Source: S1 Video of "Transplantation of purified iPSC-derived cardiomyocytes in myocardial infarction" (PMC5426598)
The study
The authors differentiate mouse induced pluripotent stem cells (iPSCs) into cardiomyocytes, select these with an antibiotic, and inject the resulting cell aggregates into the hearts of mice with an experimental infarct.

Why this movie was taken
It documents the aggregates in culture, before any transplantation. The iPSCs come from OG2 mice (Oct4-eGFP) and carry a Zeocin resistance gene under the cardiac-specific alpha-MHC (MYH6) promoter. Differentiation was started in hanging drops; embryoid bodies were moved to dynamic suspension culture on day 3, and Zeocin (400 µg/mL) was present from day 7 to day 14. The movie shows the aggregates, called "cardiac bodies", on differentiation day 14. It is a single greyscale transmitted-light view; no fluorescent marker is displayed, and the caption mentions no tracer staining. No clock or scale bar is printed, and the frame interval and total duration are not stated.

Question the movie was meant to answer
What do the aggregates look like after selection, and do they show any activity of their own during the recording; if so, which ones, where, and with what timing?

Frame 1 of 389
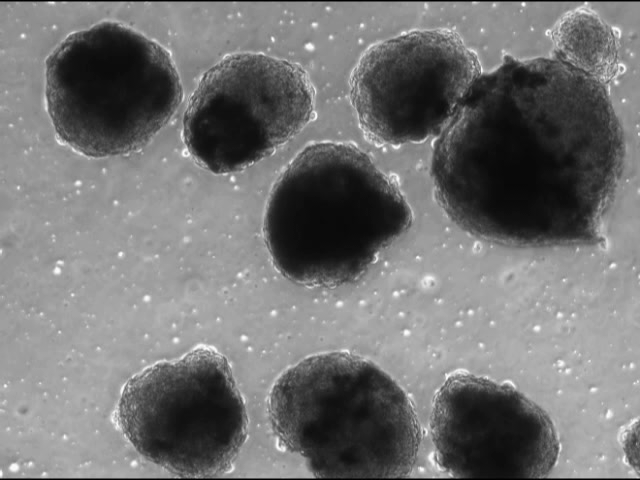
Each of these ten or so bodies is a compact aggregate grown from an embryoid body, in which differentiating iPSCs should have been culled to leave mostly cardiomyocytes. Zeocin breaks DNA, and only cells that have switched on the alpha-MHC promoter make the resistance protein, so non-cardiac cells and leftover pluripotent cells should die. In similar mouse cultures, immature cardiomyocytes depolarise spontaneously; calcium entry triggers further release from the sarcoplasmic reticulum, myosin pulls on actin, and gap junctions spread the excitation so that an aggregate contracts as a unit. The movie tests whether these bodies do this unprompted, and whether separate or touching bodies share a rhythm.

The cells have stayed tightly cohesive after a week of selection: most bodies are rounded, with a translucent cellular rim around a core too thick or dense to pass much light. That opacity could also include dead material, and it cannot identify cell type. The small particles around them are probably partly remnants of killed cells. The largest body abuts a neighbour and carries a small paler one, contacts that could couple them electrically or merely mechanically, and it tapers to a point on its lower side. One still frame cannot show whether any body is contracting or at rest.

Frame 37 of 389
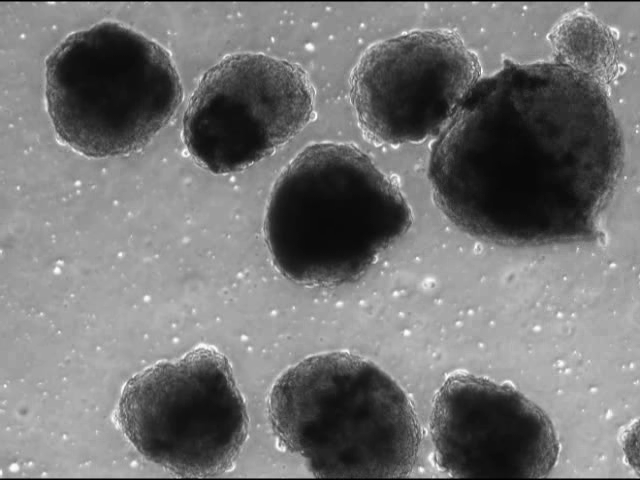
The largest body is contracting on its own, so it contains working, probably electrically coupled muscle. Its upper margin flattens inward, its pointed lower corner is drawn in slightly and its opposite flank bulges outward. Muscle hardly changes volume when it shortens, so tension along one axis should push tissue out elsewhere; this also suggests that the contractile cells are unevenly distributed or aligned. The same beat peaked at frame 7, and the muscle rested between: an interval of 30 frames.

Every other body beats too, through smaller movements of its rim, and each keeps its own time. The central body beats at about frames 11, 22 and 32, the farthest body at 4, 13 and 31, the body with the dense lobe at 5 and 25, and the row of three at still other moments. The body cut off at the field edge is fastest, about every 7 frames. Working cardiomyocytes are therefore present in all of them.

The abutting neighbour beats at frames 4 and 24, out of step with the largest body, so contact has not given them one rhythm. The small attached body is pulled along at frames 7 and 37, and near frame 12 it makes a weaker movement that is probably its own.

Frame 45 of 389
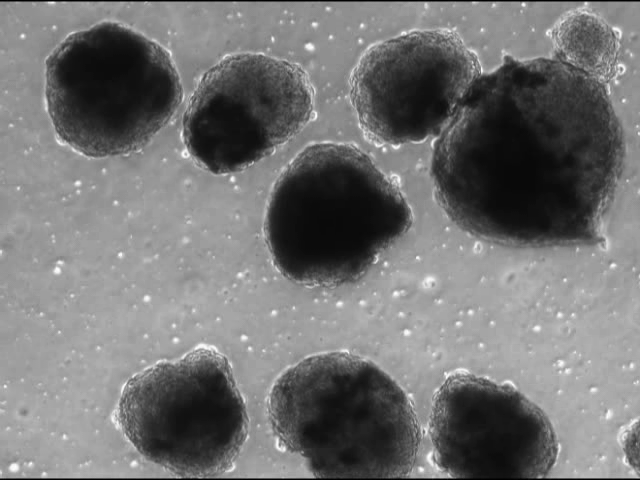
The largest body relaxes from its beat: its upper margin rounds out again, the flank that had bulged draws back in, and the pointed corner slides outward to its resting place. Most of this is done by about frame 40 or 41, and the shape then holds nearly steady to frame 45, so relaxation takes only a few frames, a small part of the 30 between the two contractions.

The margin, flank and corner recover almost together, as expected if coupled cardiomyocytes repolarise as one unit, although any short delay across the body could not be resolved. Underneath, calcium is probably being returned to the sarcoplasmic reticulum and pushed out through the sodium-calcium exchanger. Myosin then lets go, and stretched, less contractile tissue and matrix may help spring the body back.

Other bodies fire while the largest one rests: the farthest body at frame 41, the central body at 42–43, the body with the dense lobe at 44 and the row member nearest the field edge at 45. Their pacemakers evidently do not wait for the largest. The small attached body settles back with the rising margin, then starts a weaker movement of its own at frame 45. The abutting neighbour stays quiet.

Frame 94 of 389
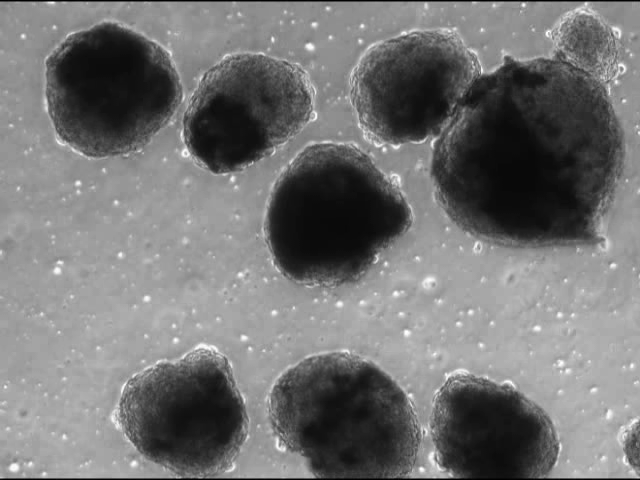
The largest body beats twice more, peaking at frames 59 and 90, and by frame 94 it has almost finished relaxing. The intervals are 22 and then 31 frames, after the earlier 30, so its pacemaker fires unevenly rather than at one fixed period. Each beat starts within one or two frames and is mostly over three frames after the peak, and between beats the same rounded margin and extended corner return. This argues against lasting contracture and fits calcium falling fully in each diastole.

The other bodies keep their own timing. The central body beats about every 10 or 11 frames (53, 64, 75, 85), very evenly. The farthest body also fires every 10 or 11 frames but leaves a gap of about 18 between frames 73 and 91. One end of the row of three beats every 16 or 17 frames, almost like a clock, so the unevenness elsewhere cannot come from uneven sampling of time.

The abutting neighbour beats at frames 49 and 75, away from the largest body's beats; at 59 and 90 only its touching side is dragged. The small attached body probably beats weakly at about 46 and 89 as well as being carried.

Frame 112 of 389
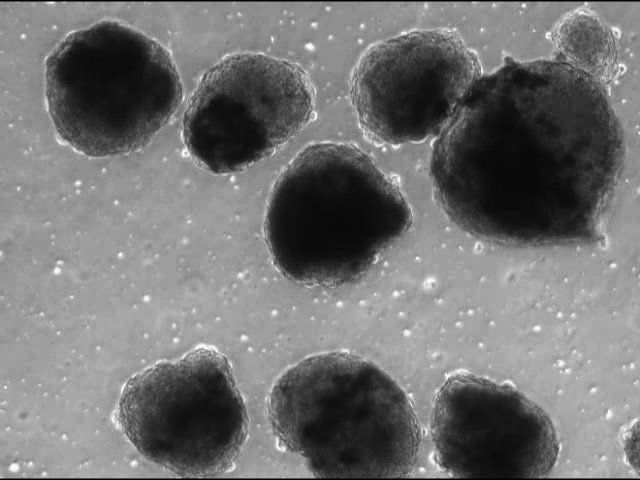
The largest body starts another contraction at frame 112, after resting from about frame 95 through frame 111. Its upper margin flattens slightly, the dense tissue beneath moves inward, and the flank facing the central body edges outward. The displacement is only about a third of a full beat and the pointed corner has barely moved, so the muscle is caught early in shortening, as calcium rises and myosin begins to pull.

This onset comes about 22 frames after the beat at frame 90. Intervals have so far run long, short, long, short (30, 22, 31, about 23 frames). Such pairing could come from two competing pacemaker sites, or from one site whose impulses do not always get out to the rest of the muscle; outlines alone cannot tell these apart.

The abutting neighbour beat at frame 96, 6 frames after the largest body, and the central body at about 96 and 106. The farthest body fires at 101 and 111, and the dense-lobed body at 106. These separate schedules show that several pacemakers run side by side in the same medium.

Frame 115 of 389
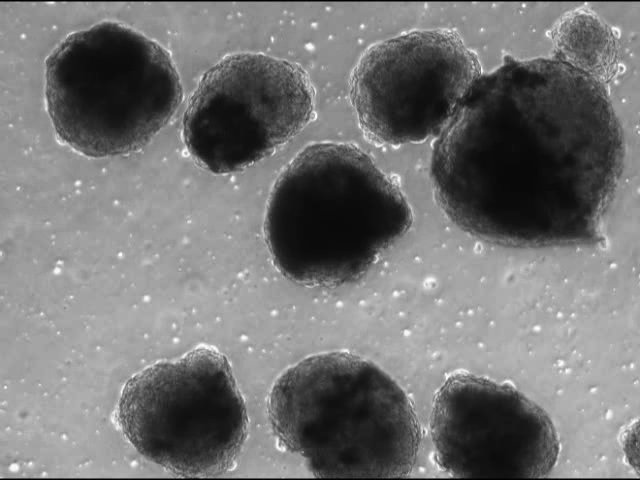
The largest body completes its contraction and relaxes within this interval, so the weak shape at frame 112 was early shortening. At frame 113 the upper margin and its small projection are pulled furthest inward, the flank facing the central body bulges most, and the pointed corner lifts slightly. The margin is already rising at frame 114, and by frame 115 the outline is close to its resting shape.

Tension thus peaks and mostly dissipates within about three frames, as brief as the relaxation after frame 37. This fits a short, synchronised calcium transient across coupled cardiomyocytes, with prompt calcium removal and probably some elastic recoil.

The small attached body is carried with the margin. The abutting neighbour is dragged on the side that touches the largest body, by about as much as the margin itself moves in other beats of this group, while its far side stays nearly in place. That pattern is a mechanical tug; it does not fire a beat of its own here. The contact therefore transmits force without visibly transmitting excitation. At the end of the row of three farthest from the field edge, a separate body is shortening by frame 115 while the largest one relaxes, another sign of independent pacemakers.

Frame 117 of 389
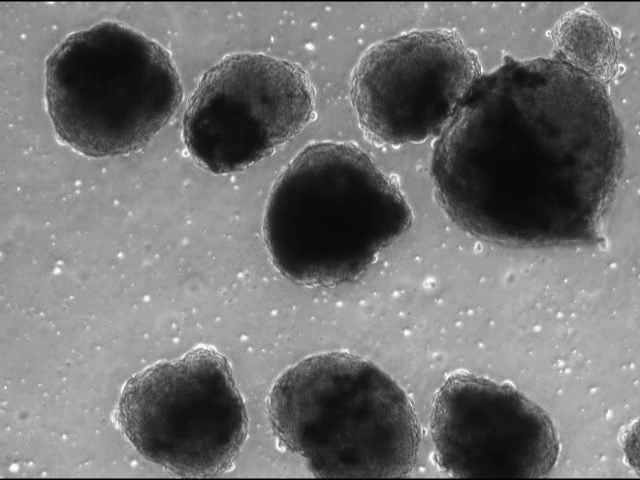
The largest body finishes relaxing and stays at rest. The flank facing the central body settles back by a last small amount, while the upper margin and pointed corner hold their resting positions. This slower tail after the fast recovery probably reflects the last cross-bridges detaching and the tissue recoiling. No second contraction follows immediately, so the beat at frame 113 is a single one rather than the start of a rapid burst.

The central body beats as the largest one rests. At frame 117 its far flank, on the side away from the largest body, is pushed outward and its tip drawn slightly in, while nearby particles stay in place. The movement is small, but it matches the body's earlier beats in form and falls on its even schedule of one beat every 10 or 11 frames, the last at frame 106. The central body thus has its own pacemaker and is not being tugged by the largest. The row member that began shortening at frame 115 is relaxing again by frame 117.

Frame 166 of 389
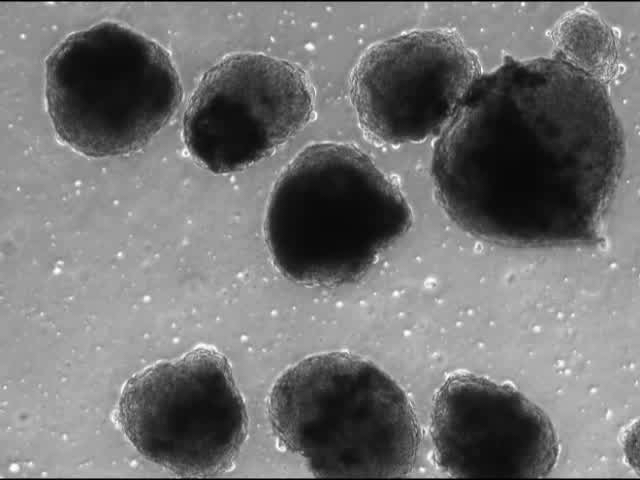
The largest body beats once in this interval, peaking at frame 145, about 32 frames after the last, and is back at rest by about 149. The long–short pairing of its intervals therefore continues. It returns to the same outline, with its margin rounded and corner extended, as expected of muscle in diastole.

The central body's beating is now well established: after frame 117 it beats at about 127, 138, 148 and 159. In its larger beats the whole body first shifts toward its tip, drawing the far flank in, and a frame later the far flank swings outward and the tip pulls back. Contraction spreading from one side could produce this rocking.

The abutting neighbour beats at 121 and 147. Its beat at 147 follows the largest body's by two frames, but the one at 121 had no partner, so shared excitation is not shown. The small attached body makes a weak movement of its own at 134, when the largest is at rest.

From about frame 150 to 161 nearly every body but the central one is quiet. Some of these frames are almost identical, so a beat of the fast body at the field edge may have been lost, but the others' gaps resemble pauses seen elsewhere or fall within their usual intervals.

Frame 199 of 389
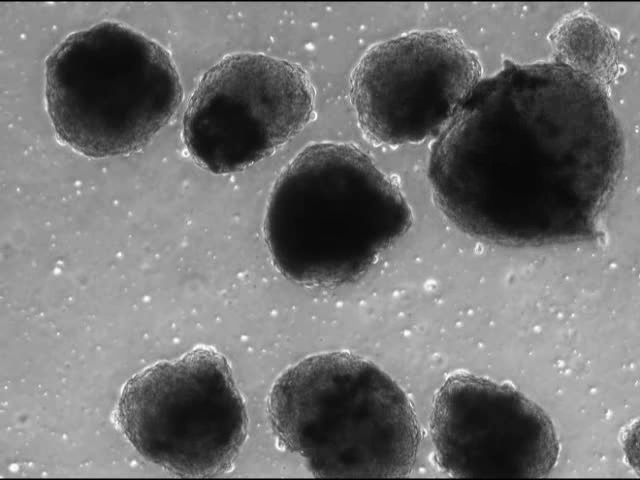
The largest body beats at frame 168 and again at frame 199, where it is close to peak contraction. Its upper margin and small projection are drawn inward, the flank facing the central body bulges, and the pointed corner lifts. This is the same deformation as in the earlier beats, so the same arrangement of coupled muscle is probably being recruited each time, as calcium rises and myosin pulls.

The beats at 90, 113, 145, 168 and 199 are separated by 23, 32, 23 and 31 frames. The pacemaker is neither steady nor slowing: short and long intervals alternate, while the size of each beat stays much the same, so filling of the calcium store does not obviously suffer after the short ones.

The abutting neighbour beats at 173 and then again at 199, this time together with the largest body. Its far rim deforms as in its solitary beats, so this is its own contraction and not only a tug. The coincidence could mean weak coupling or simply two similar rhythms drifting into step. The central body keeps its even pace (169, 180, 190), and the small attached body moves weakly on its own at 174.

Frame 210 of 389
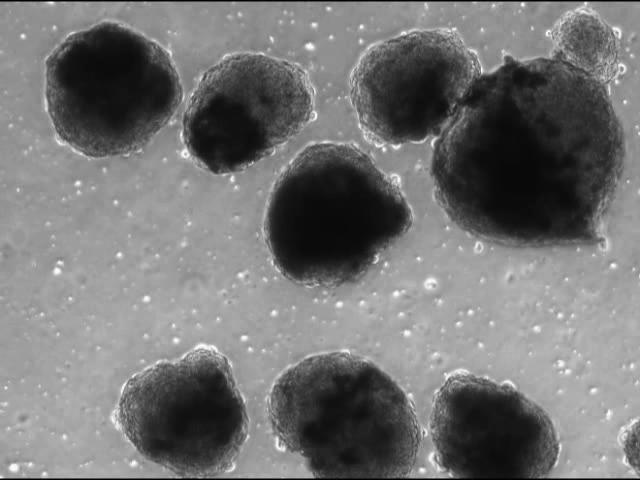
The largest body relaxes from the beat caught at frame 199 and then stays in diastole. By frame 201 the upper margin and its projection have risen most of the way back, the bulging flank has drawn in and the pointed corner has dropped outward. Any remaining recovery is slight and done by about frame 203, and the outline then holds to frame 210. This repeats the fast fall and short tail seen after frame 113, so calcium removal and elastic recoil probably follow much the same course on each beat.

The abutting neighbour peaks at about frame 199–200 and relaxes over nearly the same frames, so on this occasion the touching bodies contract almost together. Since earlier beats fell several to many frames apart, one near-match does not show that excitation crosses the contact.

Other bodies fire in turn while the largest rests: the central body at 201, the middle of the row of three at 203, its neighbour near the field edge at 205, the farthest body at 206 and the dense-lobed body at 209. The small attached body first rides back with the margin, then moves weakly by itself at 208.

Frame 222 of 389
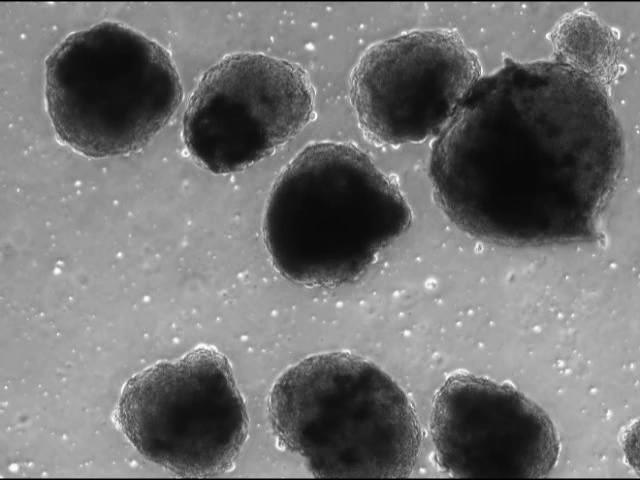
The largest body begins another contraction at frame 222, after holding its relaxed outline through frame 221. Its upper margin and small projection have moved inward, the flank facing the central body bulges and the pointed corner lifts. The displacement is about two thirds of a full beat, so shortening is well under way as calcium rises in the coupled cardiomyocytes and myosin takes up tension.

About 23 frames separate this beat from the one at frame 199, the short interval expected after a long one of 31. The alternation of short and long intervals has therefore persisted through every pair of beats so far.

The central body beats at frames 211 and 221–222, and its far flank is outward at 222. This coincides with the largest body's beat only because the central body fires every 10 or 11 frames and must sometimes overlap: its flank was already moving in at frame 221, before the largest body stirred. The farthest body beats at 215, one end of the row of three at 215–216 and the middle one at 221. The abutting neighbour is quiet apart from being dragged where it touches the largest body.

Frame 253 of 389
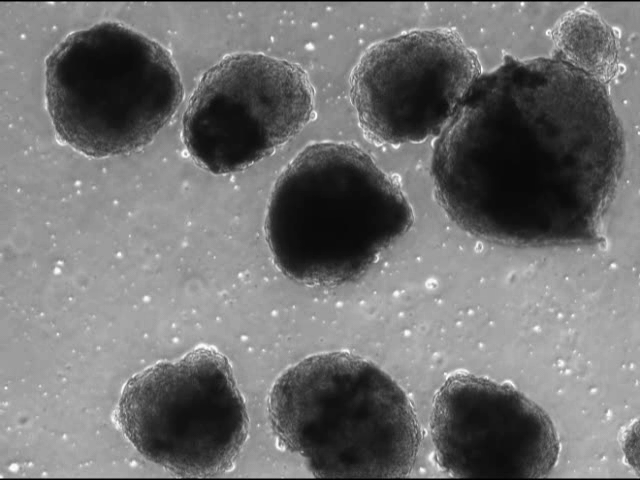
The largest body peaks at frame 223 and is back in diastole by about frame 227. Its upper margin is rounded again, the flank facing the central body is drawn in and the pointed corner extends. It then stays relaxed to frame 253, so its coupled cardiomyocytes cleared calcium as quickly as before and no beat came for 30 frames. A long interval was due after the short one of about 23, so this rest fits the alternating rhythm rather than a failure of the pacemaker.

The abutting neighbour beats at about 226–227, shortly after the largest body, and again at 252, while the largest is still relaxed. The order thus reverses, which would be odd if one simply drove the other.

The central body's far flank returns inward after frame 222, and the body beats again at about 232, 243 and 253. This even spacing, unrelated to the largest body's, is the mark of a separate pacemaker. The small attached body moves weakly on its own at 248, with the largest at rest, so it probably contains some excitable muscle too.

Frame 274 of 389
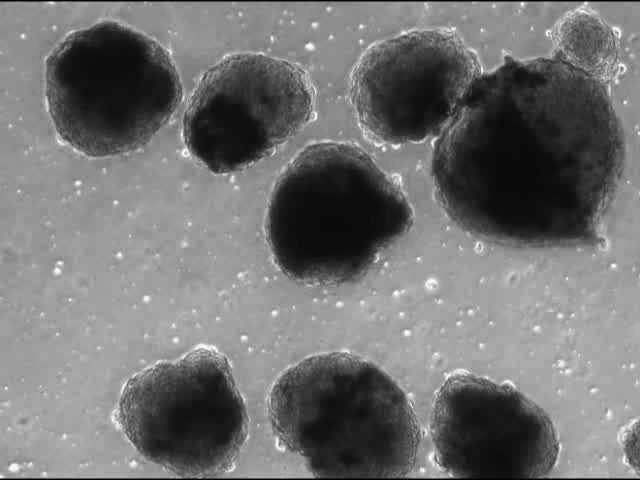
The largest body beats once, at frames 254–255, and is relaxed again from about frame 258 through 274, with its upper margin rounded and its pointed corner extended. The beat comes about 32 frames after the one at 223, completing another long interval, so the pacemaker has not paused. Calcium is probably low again in its cardiomyocytes between spontaneous depolarisations.

The central body beats at about 254, 264 and 274. At frame 274 its far flank is drawn in and its tip pushed out, the first phase of its usual rocking contraction, while the largest body is still at rest.

The abutting neighbour beats at about 272–273, also before the largest body has moved, after an interval of 21 frames. The farthest body beats at 254, 263 and 273, and the three in the row at other times (259 in the middle one, 265 at one end, 256 and 266 at the other). Separate bodies in the same medium are thus active on several schedules at once.

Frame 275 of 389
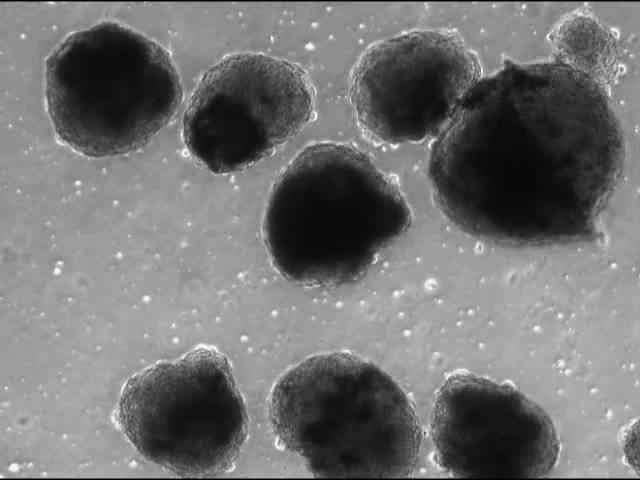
The largest body fires again. Between frames 274 and 275 its upper margin is pulled down, the flank facing the central body bulges and the pointed corner lifts, so most of a full beat develops within one frame. Such a fast onset suggests excitation spreads quickly through coupled cardiomyocytes, with calcium rising almost together.

This beat comes about 20 frames after the one at 255, the shortest interval so far but again a short one after a long one, so the alternation holds.

The central body moves too: its far flank swings outward and its tip pulls back, while nearby particles stay put. It had already begun this beat at frame 274, with the flank drawn in, before the largest body moved. A tug from the larger beat therefore cannot be the cause; this is the central body's own contraction, and the near-coincidence follows from its frequent firing.

The abutting neighbour has just beaten, at 272–273, and its touching side is now dragged by the largest body. The middle body of the row of three is also contracting.

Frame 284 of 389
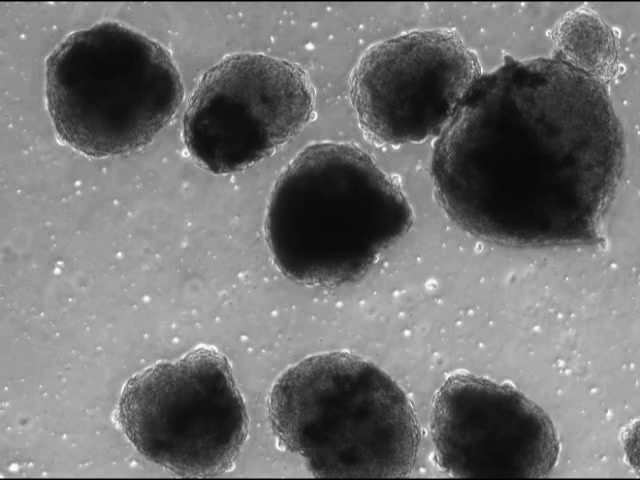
The largest body relaxes from the beat caught at frame 275 and returns to diastole. By frame 277 its upper margin and projection have risen much of the way, the flank facing the central body is drawing in and the pointed corner extends. Only slight settling remains after frame 278, and the outline holds from about 279 to 284. The peak lay at or near frame 275–276, so the rise and most of the fall again occupy only a few frames, consistent with a brief, shared calcium transient.

The central body has recovered by about frame 277 and begins its next beat at frame 284, while the largest body is at rest. It thus beats on schedule, about 10 frames after the last, without needing the larger body to move.

Other bodies take their turns: the row member near the field edge at 278, the dense-lobed body at 279, the one at the far end of the row at 281, and the farthest body starting at 284. The abutting neighbour is only released from the largest body's pull and gives no beat of its own here.

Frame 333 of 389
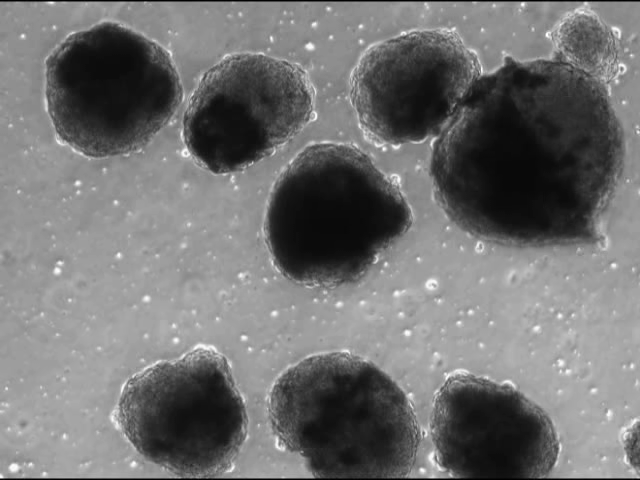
The largest body is starting another beat at frame 333, having beaten once since frame 284, at about frame 311. Its upper margin and small projection sit slightly lower and the flank facing the central body edges outward, while the pointed corner barely moves. The body was fully relaxed at frame 332 and has reached about a quarter of a full beat, so its cardiomyocytes are beginning to shorten.

The beat at 311 came about 36 frames after the one at 275, the longest interval yet, and the present onset about 22 frames later. A very short interval of 20 frames was thus followed by an unusually long one, so the sum of the pair changed little, and the alternation then resumed.

The central body beats at about 285, 295, 306, 317 and 327, each 10 or 11 frames apart, and is at rest at frame 333. Its activity therefore does not track the largest body's. The abutting neighbour beats at 299 and 327, far from the largest body's beat at 311, which argues against firm coupling across their contact. The small attached body moves weakly on its own at about 289 and 323.

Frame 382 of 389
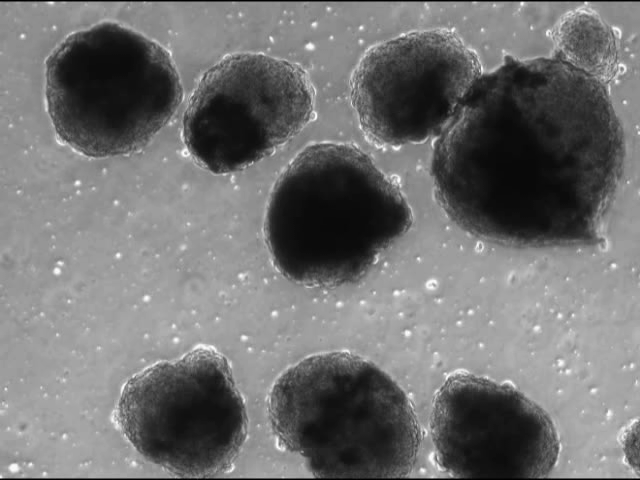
The largest body peaks at frame 334, relaxes by about 338, and beats again at frames 364–366, with its peak at 365. That is about 31 frames later, another long interval after the short one. Frame 366 falls in the relaxation of that beat, when the flank is still slightly bulged and the margin slightly low. It then rests to frame 382 in the same outline, so repeated beating has left no visible contracture.

All the other bodies stay active. The central body beats at about 338, 348, 359, 370 and 380, as evenly as before. The farthest body beats at 339, then leaves a gap of about 18 frames before 357, 366 and 378, another of its recurring pauses. The abutting neighbour beats at 355 and is contracting again at frame 382, out of step with the largest body. The small attached body makes its weak separate movement at about 370.

The row member near the field edge beats about every 10 frames until 369 and then falls silent through frame 382, so a pause can occur in one body while its neighbours continue.

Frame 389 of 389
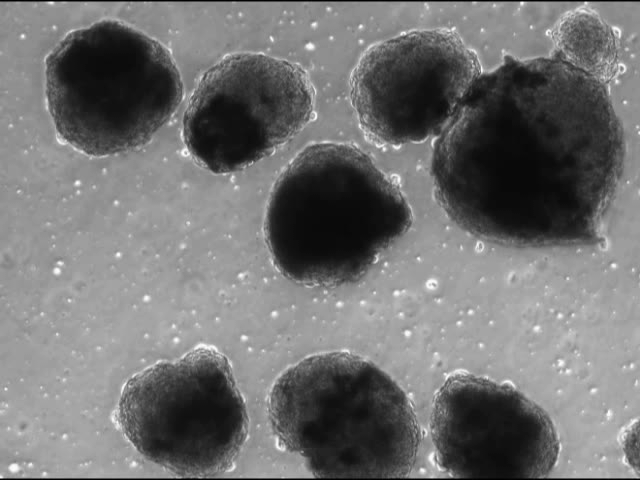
The body farthest from the largest one, beyond the neighbour with the dense lobe, contracts as the recording ends. At frame 389 its lower margin draws in, its upper margin pushes out, and the dense core shifts relative to the paler rim, while nearby particles stay put. The shape matches its earlier beats and comes 11 frames after the last one at 378, its usual interval, so a spontaneous calcium rise in its own cardiomyocytes is the likely cause even though no recovery is recorded.

The abutting neighbour finishes a beat that peaked at 382–383, and the row member near the field edge beats at about 387, ending a silence of some 18 frames. The largest body stays in diastole, its margin rounded and corner extended, 24 frames after its last peak, and the central body rests after its beat at 380–381.

The bodies are thus beating to the end, each on its own schedule. All contain contractile, excitable tissue, most of it clearly self-paced, and there is no common rhythm across the group.

